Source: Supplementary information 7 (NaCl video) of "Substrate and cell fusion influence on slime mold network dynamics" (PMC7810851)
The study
The authors place two slime molds (Physarum polycephalum, Australian strain) on opposite sides of a dish of plain agar, agar with glucose or agar with salt. They photograph them for up to 48 h and use automated image analysis to measure their vein networks before and after any fusion.

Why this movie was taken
It is one of three example videos of the time-lapse segmentation, one per substrate. The printed label gives NaCl: 1% agar with 100 mM salt, the adverse substrate. The cells start as discs 13 mm across in a 90 mm dish, lit from below; everything outside the dish edge is masked. Computer overlays: green marks regions the program labels as pseudopods (wide areas left after thin parts are filtered out, so the starting discs can be green too); thin red lines are the skeleton (midlines) of the segmented cell. The slime mold is yellow; whether the overlay strengthens this colour is not stated. The clock runs from 0.0167 to 35.7 h, about 20 min per frame. No scale bar.

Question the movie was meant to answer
How do the area, shape and vein network of two slime molds change over time on salt agar, and do they connect, when and where?

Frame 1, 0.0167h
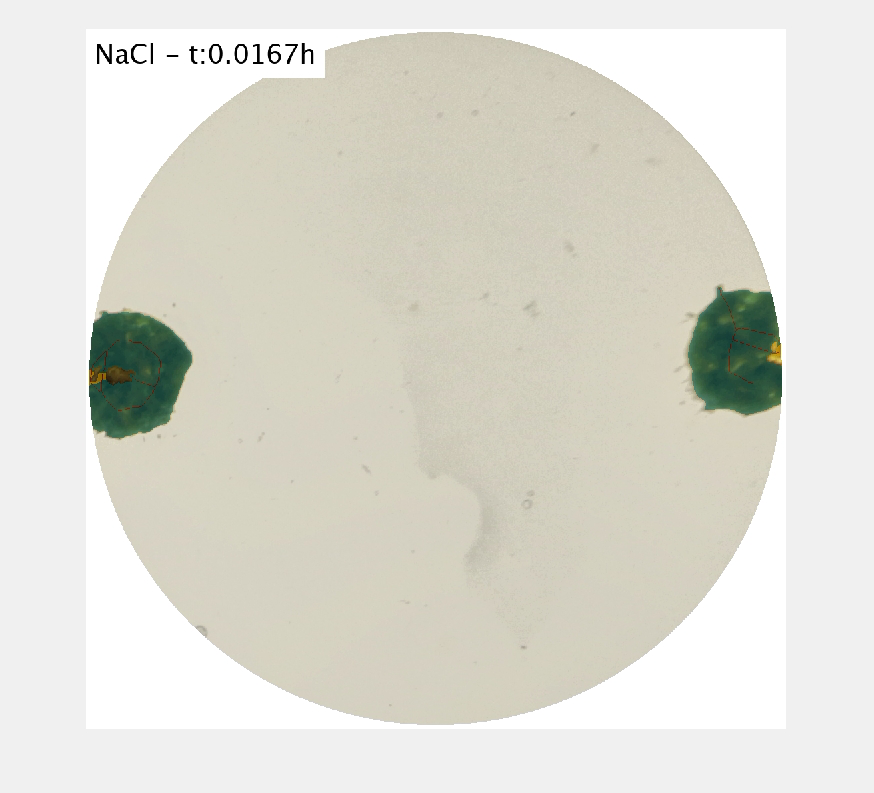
Each disc is a plasmodium of *Physarum polycephalum*, a single giant cell whose many nuclei share one cytoplasm. In this species, actomyosin in the gel-like outer layer contracts in waves roughly every one to two minutes, pushing the fluid interior back and forth. Where the cortex softens, cytoplasm pushes out a fan-shaped pseudopod. Behind it, persistent flow carves veins that carry cytoplasm, nutrients and signals. Compatible plasmodia that touch can fuse membranes and join their veins into one circulation.

The experiment asks how salt alters this programme. From other work, 100 mM NaCl is a repellent that plasmodia are slow to enter (PMC6817824), probably through osmotic and ionic stress, though they may habituate to it. To meet, the cells must cross bare, aversive agar with no food to reward the move.

One minute in, neither cell has started to explore. Both are compact, with nearly continuous margins and no fan or vein reaching onto the agar between them. The tiny irregularities on their edges could be early protrusions or traces of cutting and handling. Nearly all of each disc is labelled pseudopod simply because it is wide, so this does not show active fronts, and the few skeleton lines inside are not evidence of a vein network yet. Distances in these notes take the visible circle as 90 mm; the discs then measure about 16 mm, not 13, so true distances may be up to a fifth smaller.

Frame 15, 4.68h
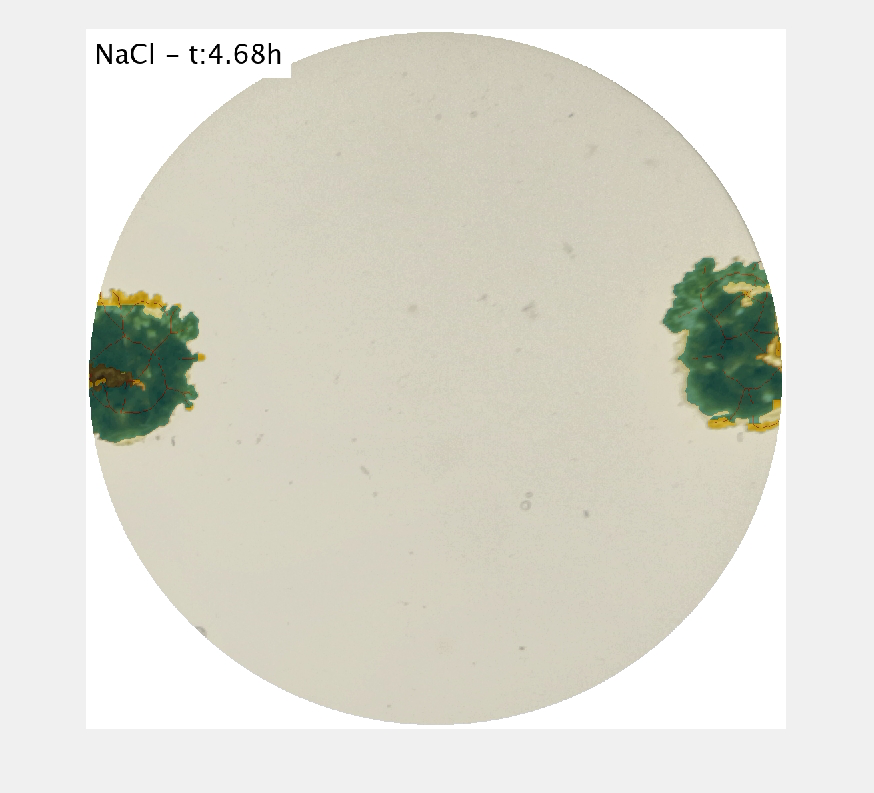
Both plasmodia have begun to explore after a long pause, but only as short, knobbly lobes. For over two hours their margins barely moved; around 3 h the edges became scalloped, and most of the outgrowth came after that, reaching only a few millimetres. The right-hand cell leads, pushing a paler, probably thinner, lobed sheet from its upper inner shoulder, plus narrow strips along its lower edge. The other cell puts out similar buds along its upper and inner margins.

Probably the cortex is softening at many small sites, letting contraction-driven cytoplasm bulge out without one site becoming a broad fan. Salt is the likelier cause of the delay: in the companion plain-agar dish, discs were scalloped by 2 h and had fans by 3 h, and earlier work found a lag of about 3 h on 100 mM NaCl (PMC6817824). Cutting alone therefore explains little, though one dish per substrate is weak evidence. Growth along the flanks gives no sign that the cells sense each other.

The narrow strips escape the pseudopod label because they are thin, yet they are probably advancing fronts. The extra skeleton branches largely follow the lobed outline, so veins remain unproven.

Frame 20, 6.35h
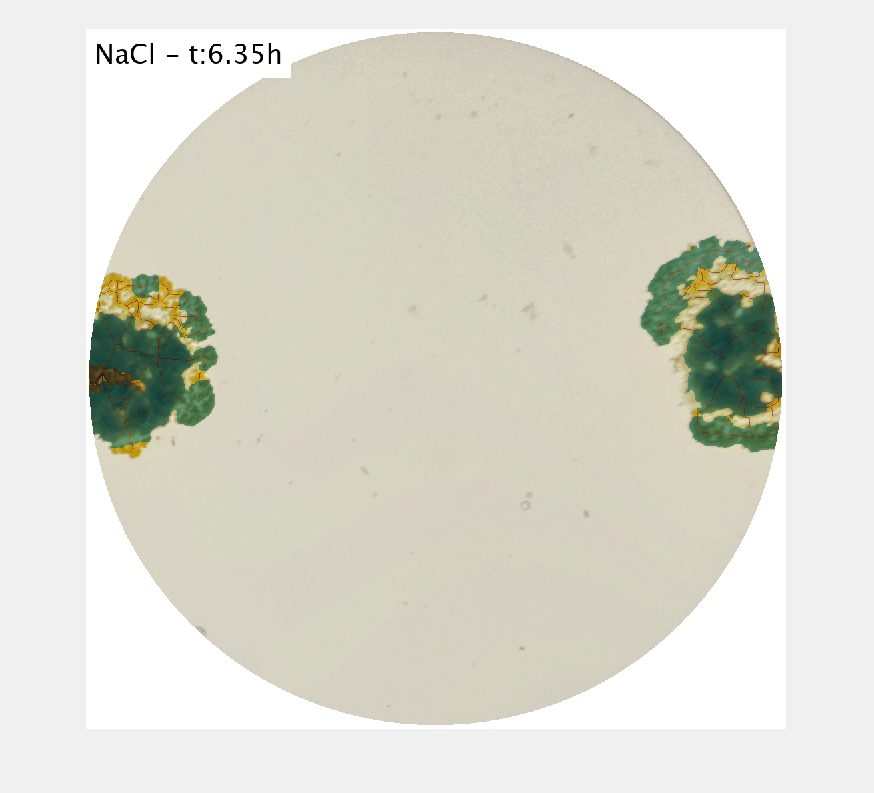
Both plasmodia are turning their scattered buds into coherent pseudopods. On the right-hand cell, neighbouring lobes merge into a crescent around the upper inner shoulder, advancing steadily by about 3 mm. The strip along its lower edge broadens into a second front, supporting the earlier guess that it was advancing. The other cell lags: its inner buds swell into separate rounded lobes, and a small new bud appears below.

Behind these fronts, a pale zone opens between pseudopod and disc, crossed by thin strands. Cytoplasm is probably draining forward, leaving thin sheet or slime-coated agar, while flow concentrates into the remaining channels. These are the first plausible veins, although flow itself is not visible and the program's labels there still shift between frames.

The thick discs persist, so most of each cell probably stays put while limited fronts probe the salt. Growth still favours the flanks, and more than 50 mm of agar separates the cells.

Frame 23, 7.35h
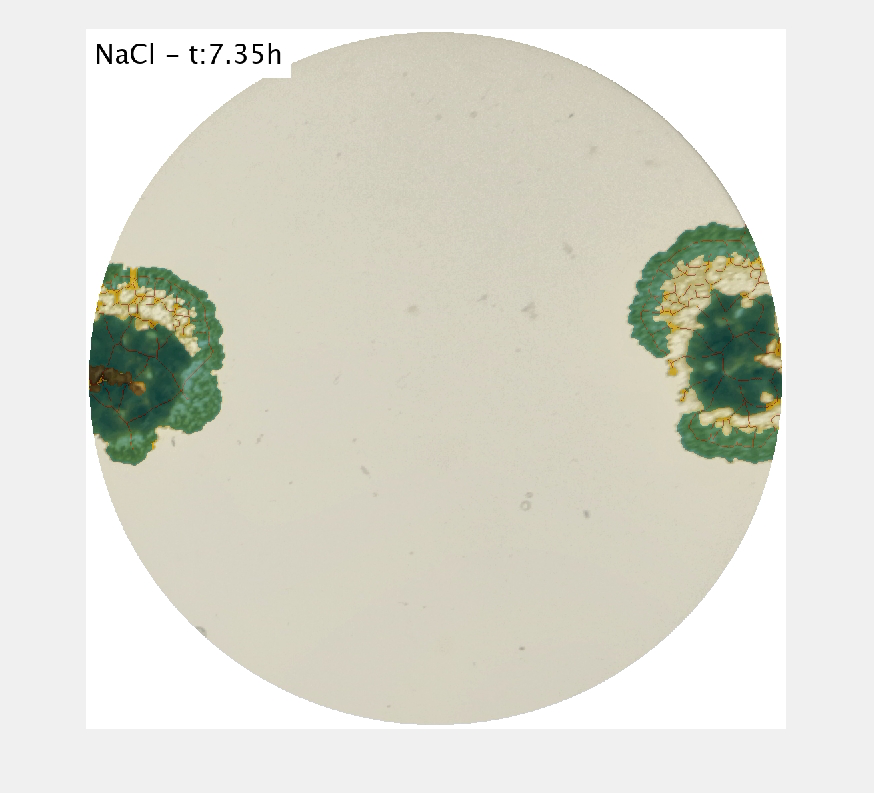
The left-hand cell has caught up in organisation: its separate buds have joined into a nearly continuous pseudopod from the upper flank around the inner side, advancing about 1 mm, while the lower bud swells. Neighbouring bulges probably fuse as cytoplasm fills the clefts between them, so that pressure pushes one shared front; part of the upper strip already existed and has only now become wide enough to be labelled pseudopod.

The right-hand cell's two fronts move out nearly 2 mm and 1.5 mm. The upper band keeps roughly its width while the pale zone behind it widens, so its rear advances too, supporting forward drainage of cytoplasm. A finer mesh of strands now crosses that zone, probably nascent veins feeding the front from the persisting disc, though the skeleton keeps rearranging. Between the fronts, two tiny buds appear on the margin facing the other cell.

About 52 mm still separates the cells. The left-hand front now partly faces its neighbour, but this spreading gives no evidence of attraction.

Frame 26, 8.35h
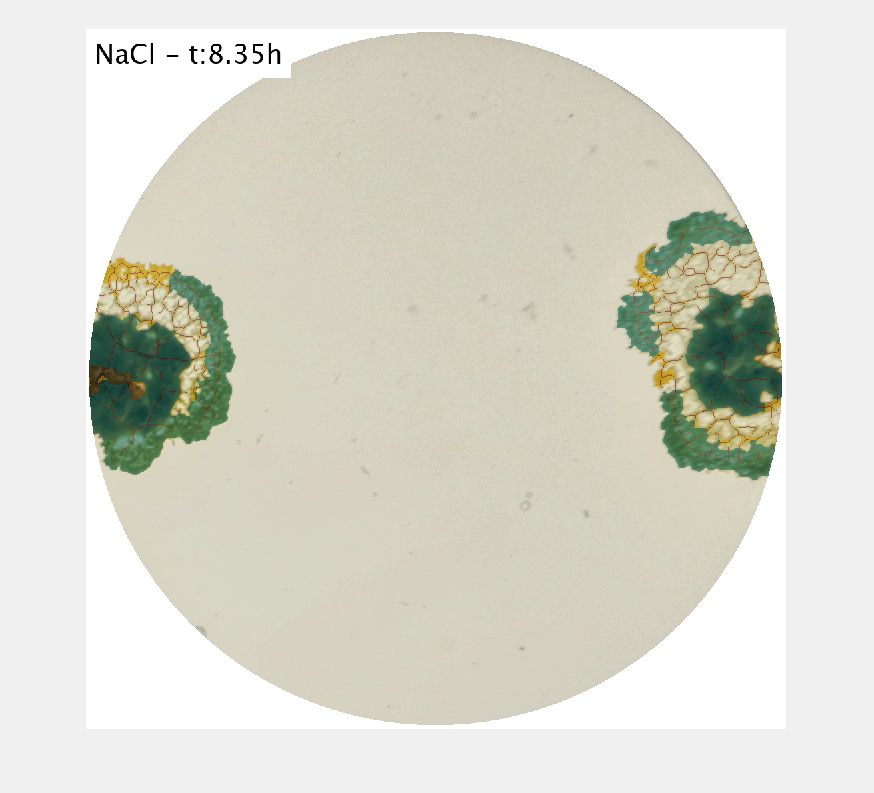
The right-hand plasmodium is now splitting one front while joining up another. Its upper crescent divides at the inner shoulder by about 8 h, leaving a thin, ragged bridge where the margin stalls while the lobes on either side gain about 1.5 mm. Flow probably favours those lobes and starves the stretch between them; salt may add to this patchiness. The lower front gains about 2 mm and spreads up the inner flank, apparently absorbing the nearer of the two small buds.

In the left-hand cell, the inner front advances about 1.5 mm and merges with the lower bud, while the upper strip thins and creeps forward. Cytoplasm is perhaps being redirected inward. A pale zone has opened behind the inner front too.

Strands in the right-hand cell's upper pale zone now outline larger, clearer loops, as expected if some channels widen and others are lost, though relabelling contributes. The gap narrows to about 50 mm, but lower fronts also advance, so directed approach remains unproven.

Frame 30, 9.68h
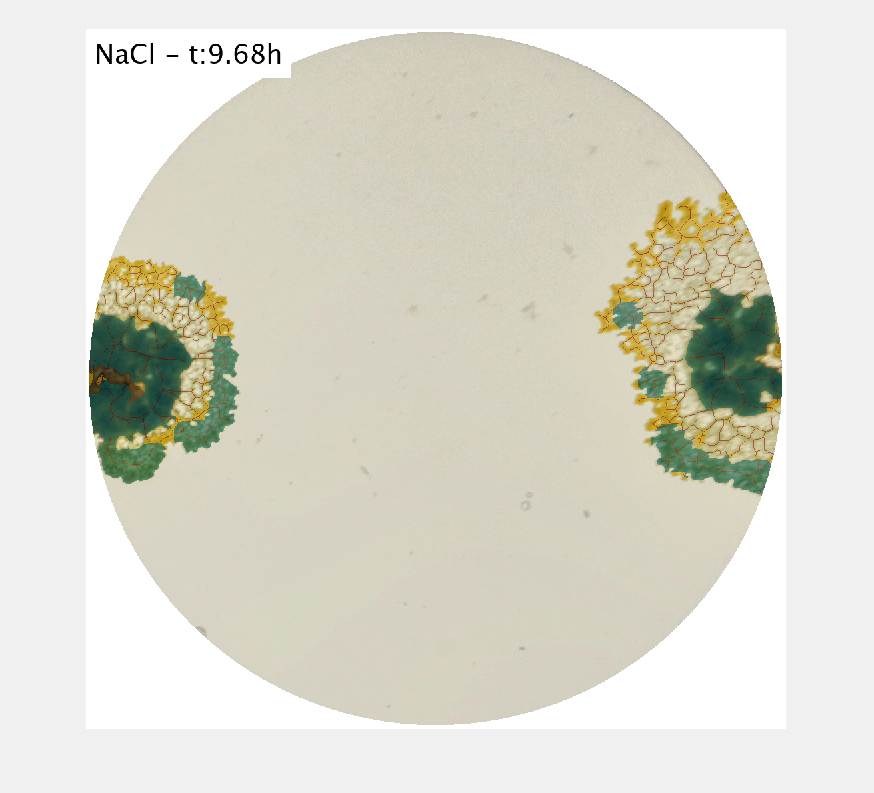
Both plasmodia are breaking their smooth pseudopods into ragged fingers, so the joining of fronts seen earlier was temporary. In the right-hand cell, the lower front gains most of its roughly 2 mm early. The upper front stalls for about an hour, despite looking favoured at 8.35 h, then pushes out narrow fingers by about 1.5 mm within the last 20 minutes. It loses its pseudopod label because the branches are thin, not because the cell has retreated. The inner lobe also narrows and frays but reaches nearly 3 mm closer to its neighbour.

Probably a limited cytoplasm supply, spread along a lengthening margin, concentrates in a few channels: stretches they feed advance while the rest stall. Salt stress could sharpen this. The mesh behind the upper front now extends almost to the finger bases, consistent with channels supplying them.

The left-hand cell falls behind again: its inner front gains about 0.5 mm and separates from the lower bud, which grows about 1 mm. The gap is about 46 mm, closed mainly by the right-hand cell.

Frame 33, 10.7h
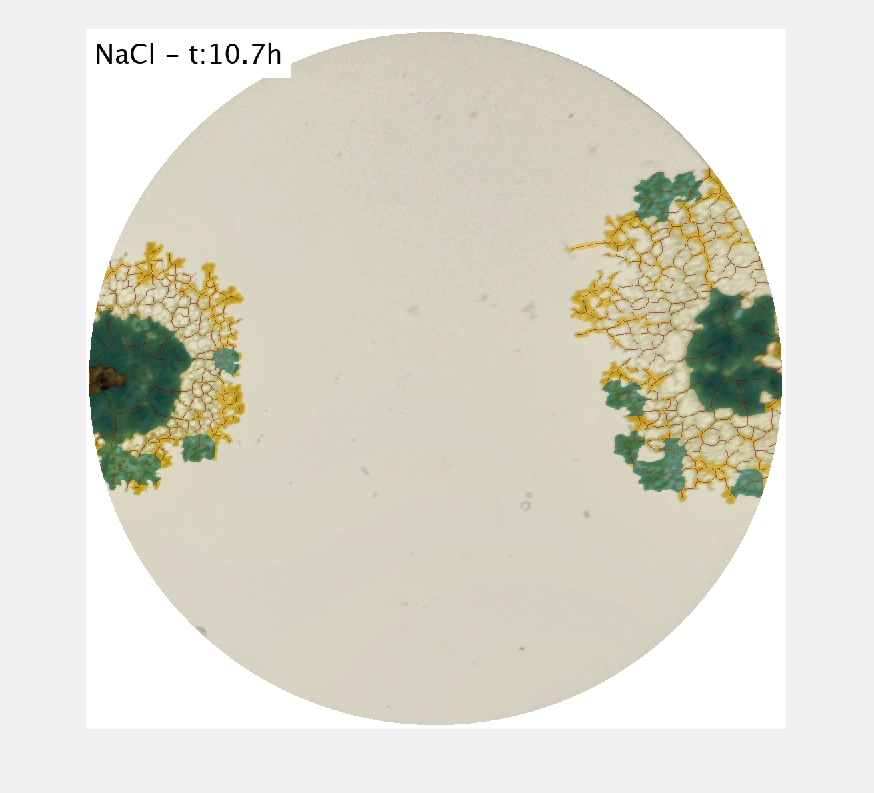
The right-hand plasmodium is concentrating its advance in a few separate lobes, while distinct supply channels emerge behind them. The upper fingers swell into a thick lobe that moves out about 3.5 mm, fairly steadily. The inner lobe gains about 3 mm and becomes a loose tree of strands. The fronts below it push 4–5 mm toward the centre, while the lower edge of the cell gains only about 1 mm.

A strand running from the disc toward the upper lobe thickens over the hour, the best vein candidate so far. In other *Physarum* work, veins with stronger flow widen at the expense of their neighbours, so it probably feeds that lobe. The straight thread beyond the upper shoulder ends on a speck already lying on the agar, so it is probably a segmentation error.

The left-hand cell's inner front frays after gaining under 1 mm; its upper fingers extend by up to 2 mm. Excluding the thread, the gap is about 42 mm. The right-hand cell's inward bias is stronger, but open agar alone could explain it.

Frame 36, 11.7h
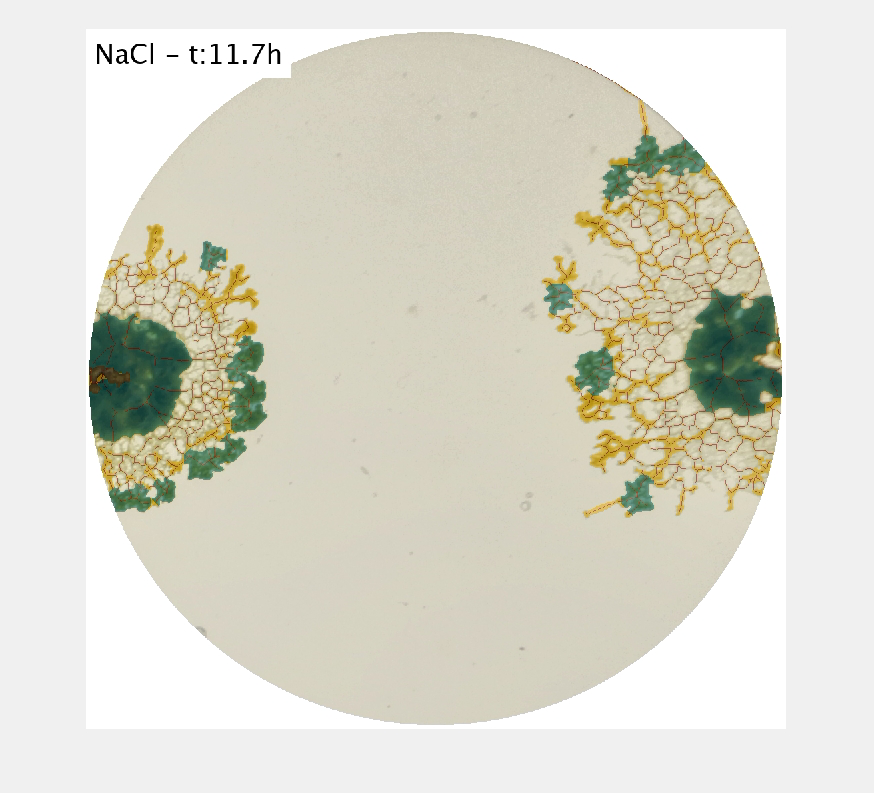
The right-hand plasmodium is now abandoning some ground while it advances elsewhere, its first clear withdrawal. Between its upper front and inner lobe, branches have pulled back, leaving faint pale traces, probably slime, on the agar; similar traces appear along its stalled lower edge. Actomyosin contraction probably returns cytoplasm from these poorly fed branches for use elsewhere. Meanwhile, the upper front gains 4–5 mm, the inner lobe about 3.5 mm and the front below it about 4 mm. The inner lobe thickens again at its tip but hangs on thin strands.

The strand I favoured as a vein no longer stands out, while thicker ones now run behind the lower inner fronts, so supply routes are probably still shifting.

The left-hand cell advances steadily by about 3 mm, rebuilding its frayed inner margin into a chain of pseudopods. The gap is about 36 mm, now closed by both cells. Straight threads reaching specks or the dish edge come and go, so they are not contact attempts.

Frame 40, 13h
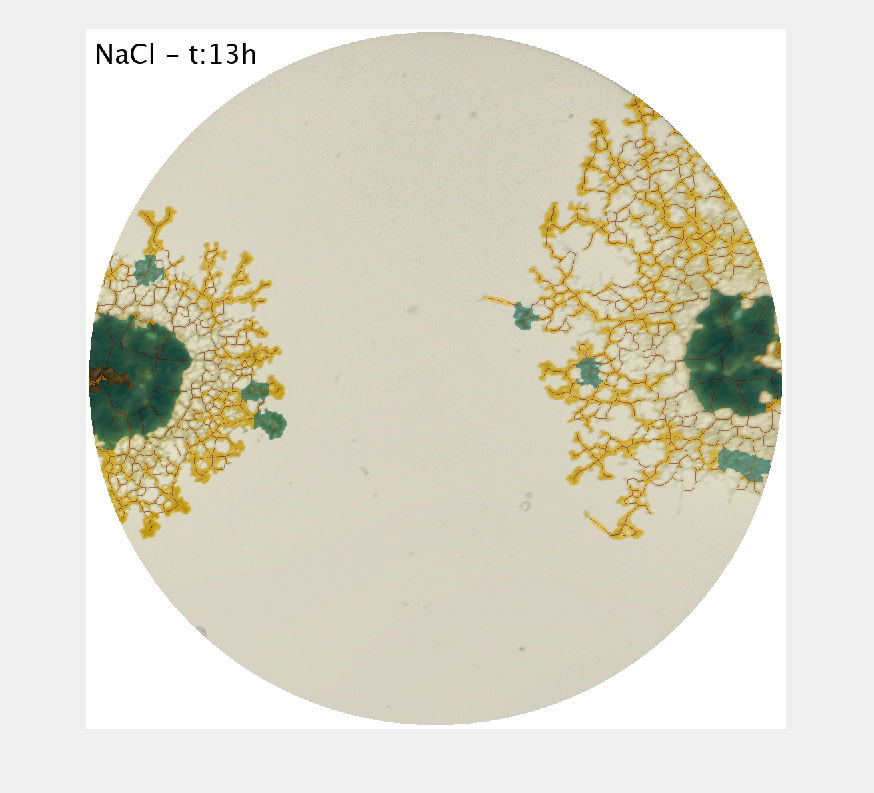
Both plasmodia are trading compact fronts for branching networks as they keep crossing the salt. In the right-hand cell, the upper front loses its pseudopod shape around 12.3 h and opens into branches, while many strands behind it abruptly appear thicker. The sudden change is partly relabelling, but because they stay thick to 13 h, cytoplasm has probably been channelled into wider veins feeding the front. The inner lobe and the front below it each advance by about 4 mm, still on branched stalks. Meanwhile, the lower edge nearest the dish wall pulls back about 2 mm, leaving faint traces, so withdrawal continues on the side that had stalled. The pseudopod label appearing there lies behind that retreating margin and is probably not a new front.

The left-hand cell's chain of pseudopods frays into fingers too, gaining about 3 mm inward and below. Excluding another thread that ends on a speck, the gap is about 29 mm. Neither cell visibly reorients toward the other, so attraction remains unproven.

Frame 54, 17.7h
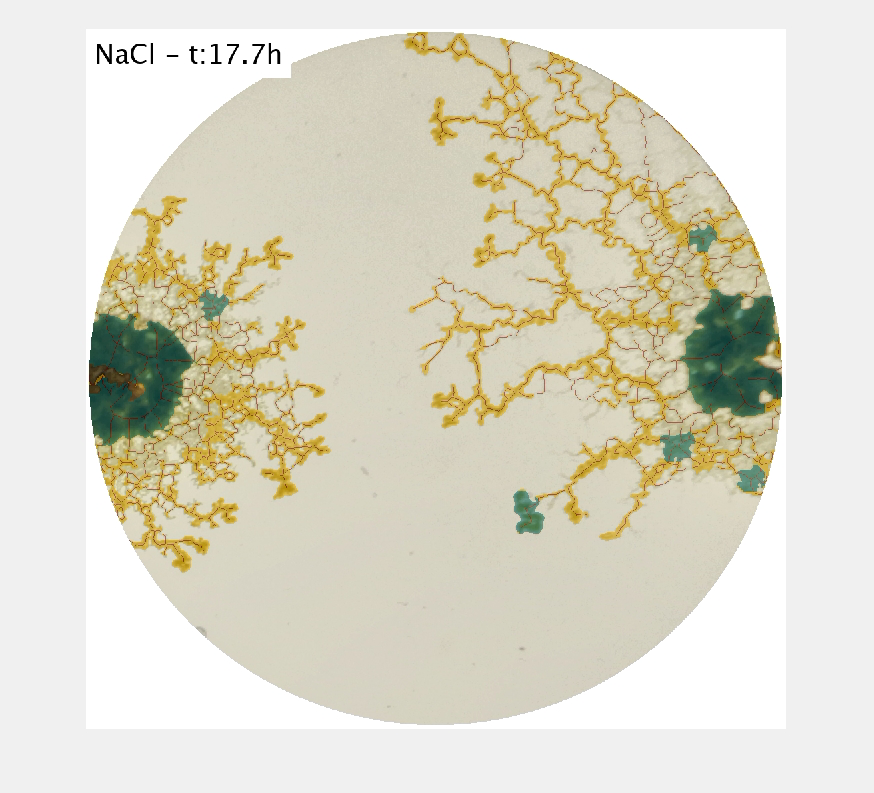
The right-hand plasmodium is turning its dense mesh into a sparse transport network. Many fine strands disappear, leaving probable slime traces, while fewer, sturdier veins link the disc region to distant tips. Probably, flow-rich tubes widen and contraction empties weaker ones, freeing cytoplasm for exploration without the cell having to grow.

By 16 h its upper front, already against the dish wall at 13 h, has run about 25 mm further along it. Between 15.3 and 16 h its inner lobe and the front below join through a thick strand that is still present, though thinner, at 17.7 h. This is probably fusion between branches of the same cell, giving flow an alternative route.

The left-hand cell extends fingers inward by 5–6 mm but keeps a finer mesh. The gap shrinks from 29 to roughly 13 mm by 16 h, then approach nearly stops. Some of the right-hand cell's inner tips thin and pull back, probably losing supply. The cells have not connected, and this stall together with the long advance along the wall favours general exploration over attraction.

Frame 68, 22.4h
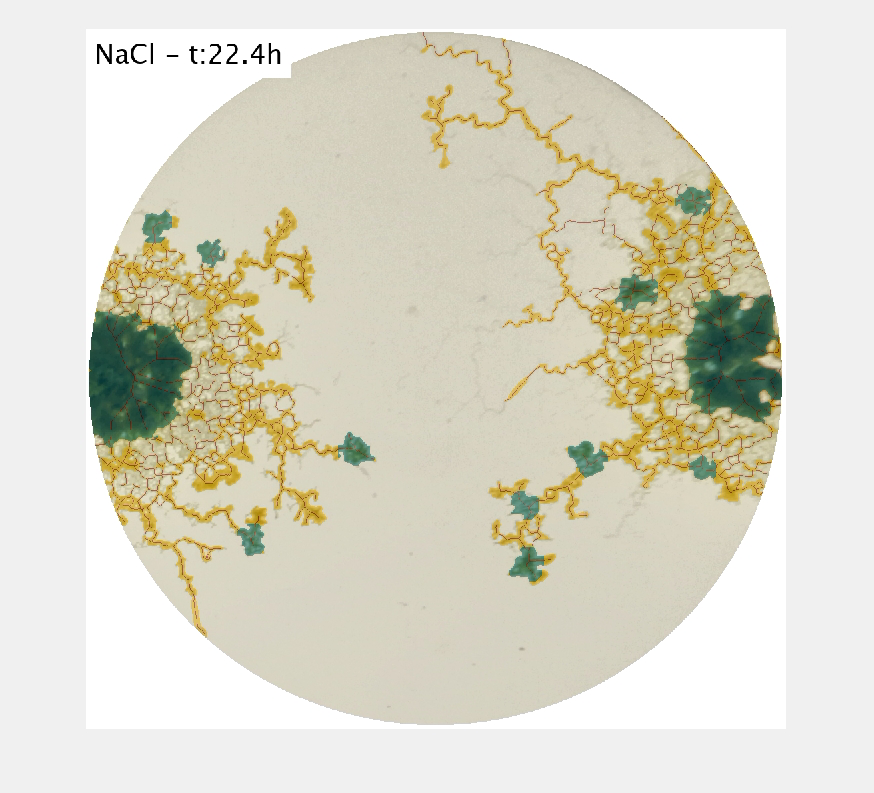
The right-hand plasmodium is now retreating from most of the agar it explored, probably pulling cytoplasm back toward its base. The loop between its inner lobe and the front below thins from about 20 h, breaks by 21.7 h and is nearly gone by 22.4 h, so that link was temporary. Parallel upper branches vanish too, leaving faint traces, probably slime, and one main vein toward the dish wall. As they empty, the mesh around its disc thickens, mainly after 20.7 h, as expected if contraction drives their contents inward. Pseudopod labels within this mesh are probably swollen nodes, not fronts.

Exploration continues where supply holds: its lower inner branch advances about 6 mm, forming new lobes. The left-hand cell retracts some fingers but sends another about 5 mm inward, mostly between 20.7 and 21.7 h. Its straight lower thread ends on a speck, so it is probably an error. The gap is about 15 mm, without contact; retreat from the facing side further weakens the case for attraction.

